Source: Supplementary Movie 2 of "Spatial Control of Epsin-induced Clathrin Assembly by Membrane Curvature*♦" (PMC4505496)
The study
The authors rebuild part of clathrin-mediated endocytosis without cells. They add purified epsin1 (a clathrin adaptor that binds the lipid PIP2) and clathrin to artificial membranes of different shapes and follow them by real-time fluorescence microscopy.

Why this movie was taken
It films the epsin step alone, with no clathrin added. The templates (SMrT) are narrow lipid membrane tubes, pulled out of large vesicles by buffer flow and resting lightly on PEG-coated glass in a flow cell. The lipid mix is DOPC:DOPS:PIP2 with a trace of the far-red dye DiD. Rat epsin1, made in bacteria and labelled with Alexa Fluor 488, is flowed in at 200 nM. The grey signal, bright on dark, should be the epsin fluorescence; the channel is not printed on the frames. Single panel, 100x objective, 25 °C. The printed clock runs from 0.1 to 64.9 s, about 0.1 s per frame. Scale bar 5 µm.

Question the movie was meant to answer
Does epsin bind to the membrane tube, how fast, how is it distributed along the tube, and does the tube change?

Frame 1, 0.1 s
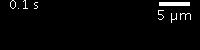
Epsin1 is one of the adaptors that link clathrin to the plasma membrane. From other work, its folded ENTH domain grips the PIP2 headgroup and, on binding, forms an extra amphipathic helix (helix 0) that wedges into the cytosolic leaflet. Its long disordered tail carries the motifs that recruit clathrin and AP2. Helix insertion (PMC3465558) and crowding of bulky tails (PMC4515776) are both proposed to bend membrane, and ENTH also favours membrane that is already curved (PMC7722716).

Here the cell is reduced to two parts: a narrow DOPC:DOPS:PIP2 tube, whose outer leaflet stands in for the cytosolic face of a highly curved bud neck, and epsin1 at 200 nM. With no clathrin to cross-link the adaptors, any pattern must come from epsin and lipid alone. Patches, thinning or breaks would point to clustering or membrane remodelling. An even coat would speak against large clusters only: ENTH oligomers have been reported on membrane tubes (PMC3682188) and on bilayers containing PS (PMC7966211), and these would be too small to see.

At 0.1 s no epsin is detectable on the tube: the field is dark, without even a faint line. The tube is presumably already in place but unseen, since its DiD is not evident in this signal. Epsin has probably not yet arrived in quantity, although low early binding could fall below the display threshold. This is the baseline for timing recruitment.

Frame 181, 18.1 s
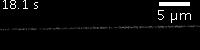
Epsin1 is now on the tube, having risen from the first traces to a continuous faint coat in about 5 s. The membrane shows no epsin until about 12 s. Faint specks appear along its path from about 12.5 s, a broken line spans nearly the whole length by 14.1 s, and after a brief flicker back below the cutoff near 15 s it returns at 15.3 s. From about 17 s the protein marks the whole visible length, roughly 30 µm, without gaps. The long silence suggests that delivery through the flow cell, not slow binding, set most of the delay, though the display cutoff may hide earlier binding and makes the onset look more abrupt than it was.

Epsin appears at both ends and the middle without a resolved front, slightly stronger toward one end. That is as expected if ENTH domains capture PIP2 all along the tube rather than spreading from one nucleation site. The surroundings stay dark, so the protein is concentrated on lipid, with little visible sticking to the PEG surface. The coat looks grainy, but at a signal this close to the cutoff that is not evidence of clusters. The tube remains straight and shows no clear break.

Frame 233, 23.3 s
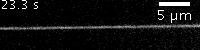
Epsin1 keeps loading onto the tube, and the coat builds everywhere at once. Its visible signal rises nearly threefold from 18.1 to 23.3 s without levelling off, so accessible PIP2 on the outer leaflet is probably not yet saturated. The dim stretches fill in within the first second or so and no patch outgrows its neighbours. This fits the earlier view that the graininess was a display-cutoff effect, and it argues against binding that spreads from a few large clusters. Small ENTH oligomers, known from membrane tubes in other work (PMC3682188), would not be resolved.

From about 21.7 s a faint speckle also emerges off the tube, more on one side and toward one end, and is widespread by 23.3 s. This is probably free epsin still rising in the flow cell, though some sticking to PEG is possible. If so, the coat's growth partly tracks delivery and is not a pure binding rate. Because the surroundings lay below the display cutoff until then, the early part of the climb is not proportional to bound epsin either.

The tube stays straight and unbroken. Its broader look is expected from a brighter, diffraction-limited line and does not show that the membrane has widened.

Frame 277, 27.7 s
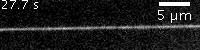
Epsin1 continues to accumulate on the tube, but the gain between 23.3 and 27.7 s is modest, smaller than the earlier climb from undetectable to a clear coat. Part of it must come from the rising background, which adds to the tube signal. Binding may therefore be slowing as accessible PIP2 fills or as binding and release approach balance, though a plateau is not yet shown.

The off-tube signal now spreads to both sides of the tube, still stronger on one. Its speckles do not persist in place, which favours free epsin in the buffer, plus camera noise, over protein stuck to PEG.

Brighter grains along the coat also change position from moment to moment, so there is no sign of stable epsin clusters. The tube shifts sideways by only 0.1–0.2 µm, back and forth, probably from flow, thermal motion or slight stage movement. It stays continuous, with no visible constriction or break, so epsin has loaded this far without severing the membrane.

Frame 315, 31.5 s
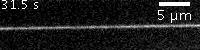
Epsin1 is still loading onto the tube, but slowly. Above its surroundings the coat is roughly a tenth brighter around 31.5 s than around 27.7 s, a gain seen only by comparing many moments because flicker between frames is of similar size. Binding and release are probably approaching balance at this epsin concentration, or accessible PIP2 is filling, though a noisy line cannot distinguish these.

The off-tube signal has not kept rising: it falls by nearly half near 29.7 s and recovers, while the coat's brightness above its surroundings barely changes. The tube signal is therefore mostly membrane-bound epsin, and the background is not a reliable gauge of free protein, which weakens my earlier reading that it tracked rising delivery.

Bright grains still do not persist in place, so epsin shows no large stable clusters without clathrin. The tube remains continuous and straight, with no resolvable thinning or scission; its sideways shift of about 0.1 µm matches the earlier wobble.

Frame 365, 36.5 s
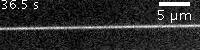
Epsin1 is still loading onto the tube, gradually and along its whole length. From 31.5 to 36.5 s the coat gains about another tenth above its surroundings, with the later moments consistently brighter than the earlier ones despite flicker. The off-tube signal also rises over this interval, and adds to the raw brightness of the tube.

A slow, uniform gain more than 15 s after the coat first appeared suggests that free PIP2 sites remain on the outer leaflet. It could reflect epsin still rising in the flow cell, or binding that slows as bulky tails crowd the surface; the signal alone cannot separate these. The line keeps the same width throughout, so a change of focus does not explain the gain.

No section of membrane pulls ahead of its neighbours, and the bright grains still change place, so denser loading has not produced large stable epsin clusters. The tube remains straight and continuous, with no resolvable constriction or scission.

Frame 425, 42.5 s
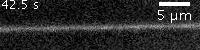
Epsin1 stays bound along the whole tube, and its loading is nearly finished. Above its surroundings the coat gains only about 5% up to 38 to 41 s and then holds. The off-tube signal rises until about 40 s and falls by roughly a quarter by 42 s, while the coat does not follow it down. Binding is probably nearing balance with release, or crowded tails are limiting access to PIP2. No section pulls ahead, so there are still no large stable epsin clusters.

At 42.5 s the tube abruptly looks dim and wide along its full length, most likely because it left the focal plane, so this should not be read as epsin release or tube swelling. The peak halves within 0.2 s, but the signal summed across the widened line stays about the same: the same epsin is spread over a broader image. Mass unbinding would lower that sum without broadening the line, and remodelling would more likely begin locally. The tube may instead have lifted from the PEG surface or be fluctuating faster than the exposure; a sharp coat returning would favour a passing focus change. The tube remains continuous, although a fine constriction could not be seen in this blur.

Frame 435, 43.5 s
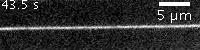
Epsin1 remained on the tube throughout. The coat spreads into its broadest, faintest haze near 42.9 to 43.1 s, then returns by 43.5 s as a narrow, bright, continuous line on the same path. Most of the signal is still there when summed across the haze, so the epsin did not leave and rebind. This supports the earlier reading of a passing focus change, probably a refocus, over a slackened or swollen tube.

The returning coat is as narrow as it was just before the blur, and within about 6% of its brightness above the surroundings. The membrane therefore carries about the same amount of epsin on both sides of the event. It also means the focus had not drifted noticeably beforehand: the line kept one width from about 25 to 42 s, so the slow gains over that stretch were probably real loading rather than sharpening.

In this view, epsin is fairly even along the membrane, with only fine grain and no distinct clusters. The tube is straight, with no visible break or constriction, though its true width lies below the optical limit.

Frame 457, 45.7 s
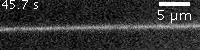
Epsin1 stays on the whole tube, and nothing in this interval points to release or remodelling. From 43.5 to 44.9 s the coat is a narrow, bright, unbroken line, slightly crisper from about 44 s. It starts to dim and widen at 45.1 s along its full length, and is still broad at 45.7 s on the same path. The signal summed across the line changes little, so again the same epsin is spread over a wider image, as expected from a loss of focus; unbinding would fade the line without widening it.

The repeat means the refocus I inferred at 43.5 s did not settle the focal plane. The focus was probably still being adjusted, although a tube resting lightly on PEG could also move up and down as a unit.

The sharp second shows epsin near-even along the membrane, its fine grains changing place, with no stable clusters, gaps or resolvable constrictions. Peak brightness across these focus swings says nothing about binding, but the steady sum shows no detectable gain or loss of epsin.

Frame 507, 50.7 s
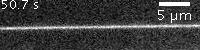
Epsin1 has stayed bound along the whole tube: its coat sharpens from the dim, wide line at 45.7 s to a fairly narrow, bright one by 47.3 s, then holds that form to 50.7 s. It stays slightly wider and less peaked than at 44 s, with the same total signal across the line. A small remaining focus offset explains that without any swelling or loss of epsin.

Between 47.7 and 47.9 s a large diffuse glow sweeps along the tube, entering past one end and lying past the other 0.2 s later. It is probably a bright particle well out of focus, carried in the buffer at more than 100 µm/s, and suggests that flow was still running along the tube. It leaves no mark on the coat.

The line looks a little brighter toward 49.9 to 50.7 s, but its surroundings brighten as much. The coat's signal above them does not change, so there is no measurable further loading here.

More than 30 s after the coat appeared, epsin remains near-even, and its bright grains shift between moments instead of growing into clusters. The tube is straight and continuous, so epsin alone has caused no visible scission here, although nanometre-scale thinning would not be resolved.

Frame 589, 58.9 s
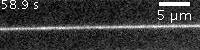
Epsin1's coat shows no net change over these 8 s: the membrane is about as brightly and evenly covered at 58.9 s as at 50.7 s, to within a few percent above its surroundings. A slight dip near 54.9 to 56.1 s recovers by 57.5 s. It coincides with surroundings that darken by about a quarter and a marginally wider line, and the coat's summed signal above those surroundings barely moves, so it reflects free epsin, illumination or focus rather than release from PIP2.

The line stays narrow throughout, so this extends the steady stretch and is good evidence that binding has reached a plateau. Epsin is probably at a balance of binding and release, or limited by accessible PIP2 or crowding. A constant total cannot show whether individual molecules are exchanging, and slow bleaching could hide some further binding.

Bright grains still change place, so no large stable clusters have formed. The tube remains straight and continuous, with no visible scission more than 40 s after the coat appeared.

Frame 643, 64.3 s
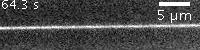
Epsin1 still coats the whole tube near the end of this record, at the same level as before. The line looks brighter by 64.3 s, but the off-tube signal rises by about half over the same last two to three seconds, and the coat's signal above its surroundings is unchanged from 59 s. More free epsin in the buffer is the likeliest cause, perhaps with stray light; brighter illumination alone would have brightened the coat too. The plateau described at 58.9 s therefore holds, and if free epsin did rise, the coat did not respond, as expected if accessible PIP2 is nearly full or crowded. That last step is a guess, because this background has not been a reliable gauge of free protein.

Nearly 50 s after the coat appeared, epsin remains near-even along some 30 µm of membrane. That fits ENTH domains capturing PIP2 all along the tube, with no large stable clusters forming in the absence of clathrin. The tube stays straight and unbroken, so epsin alone has not visibly cut it, although nanometre-scale thinning or helix-driven curvature changes would be invisible here.

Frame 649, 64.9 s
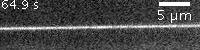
Epsin1's coat does not visibly change over this last 0.6 s: it stays narrow, continuous and about equally bright along the whole membrane, and the tube shows no break or resolvable constriction. Bright grains differ from one moment to the next and leave almost no trace after 0.2 s, so they are mostly noise on an even coat. Their changing places rule out bright, long-lived clusters, but are not evidence that epsin itself is moving. In a companion movie, the clathrin foci on epsin-coated tubes do hold their places for seconds, so lasting clusters of that size would have been seen here.

The record therefore ends with epsin held along PIP2-containing membrane, consistent with ENTH domains binding all along it, and with no sign that epsin alone sorts into patches or cuts the tube. Oligomers below the optical limit remain possible. Whether the coat is truly saturated, and whether bound molecules exchange with those in the buffer, remains open; washing out free epsin or photobleaching a segment would test exchange, and the DiD signal would report on tube thinning.

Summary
Epsin1 binds the outer leaflet of a PIP2-containing membrane tube, which stands in for a curved endocytic neck. From other work, its ENTH domain grips PIP2 and inserts a helix, while its disordered tail recruits clathrin, absent here. No epsin is detectable until about 12 s. Faint specks follow, a broken line spans nearly the whole tube by 14.1 to 15.3 s, and from about 17 s a faint coat covers all the visible membrane, roughly 30 µm. Epsin then loads along the whole length, quickly to about 24 s and more slowly to about 38 s, after which the coat's signal above its surroundings stays within about 10% to 64.9 s. Around 42.5–43.3 s and 45.1–46.7 s the line dims and widens everywhere at once, then sharpens, while the signal summed across it changes little; focus changes are the likely cause, not release or swelling. Later rises and dips in raw brightness, including the rise near 64 s, follow the off-tube signal. At 64.9 s epsin still coats a straight, unbroken tube, with no large stable clusters.

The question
The movie answers partly. Epsin binding is clear: the dark field at 0.1 s becomes a continuous line by about 17 s that persists to 64.9 s. The distribution is also fairly clear, near-even at optical resolution, with one end only slightly brighter, as its surroundings are too. Speed is bounded: a visible coat forms within about 5 s of the first specks and reaches a plateau some 25 s after them. Unknown arrival time and a display cutoff that hides the weakest signal prevent a rate constant. The tube shows no visible cut, bulge or retraction. Whether it thins is unanswered, because its width is below the optical limit and DiD is not shown. PIP2 dependence is not tested.

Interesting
First, epsin's fast rise is followed by slower loading and then a plateau. Tail crowding could slow access to PIP2 (each disordered tail is estimated to cover about four times the area of an ENTH domain, PMC4515776), or delivery could still have been rising. The plateau is fairly secure, although bleaching could hide slow further binding; the cause of the slowing is a guess. Titrations compared with ENTH domain alone, with free dye marking arrival, would separate these.

Second, epsin stays near-even without clathrin, whereas a companion movie shows lasting clathrin foci on epsin-coated tubes. Patchiness at that scale therefore probably needs clathrin. I am fairly confident about the absence of large, lasting epsin clusters, but not about small ones: ENTH oligomers are reported on membrane tubes (PMC3682188) and on PS-containing bilayers (PMC7966211), and this tube contains DOPS. Adding clathrin to the same tube while imaging both proteins, and tracking single epsins, would show whether epsin gathers under the foci.

Third, the tube survives nearly 50 s under an epsin coat, although other work links ENTH helix insertion to membrane fission (PMC3465558). Coverage, tube radius or tension may keep it below a scission threshold. Survival is clear for this tube; the reason is a guess. Varying epsin dose and tube radius while monitoring DiD, with a helix-0 mutant as control, would test it.

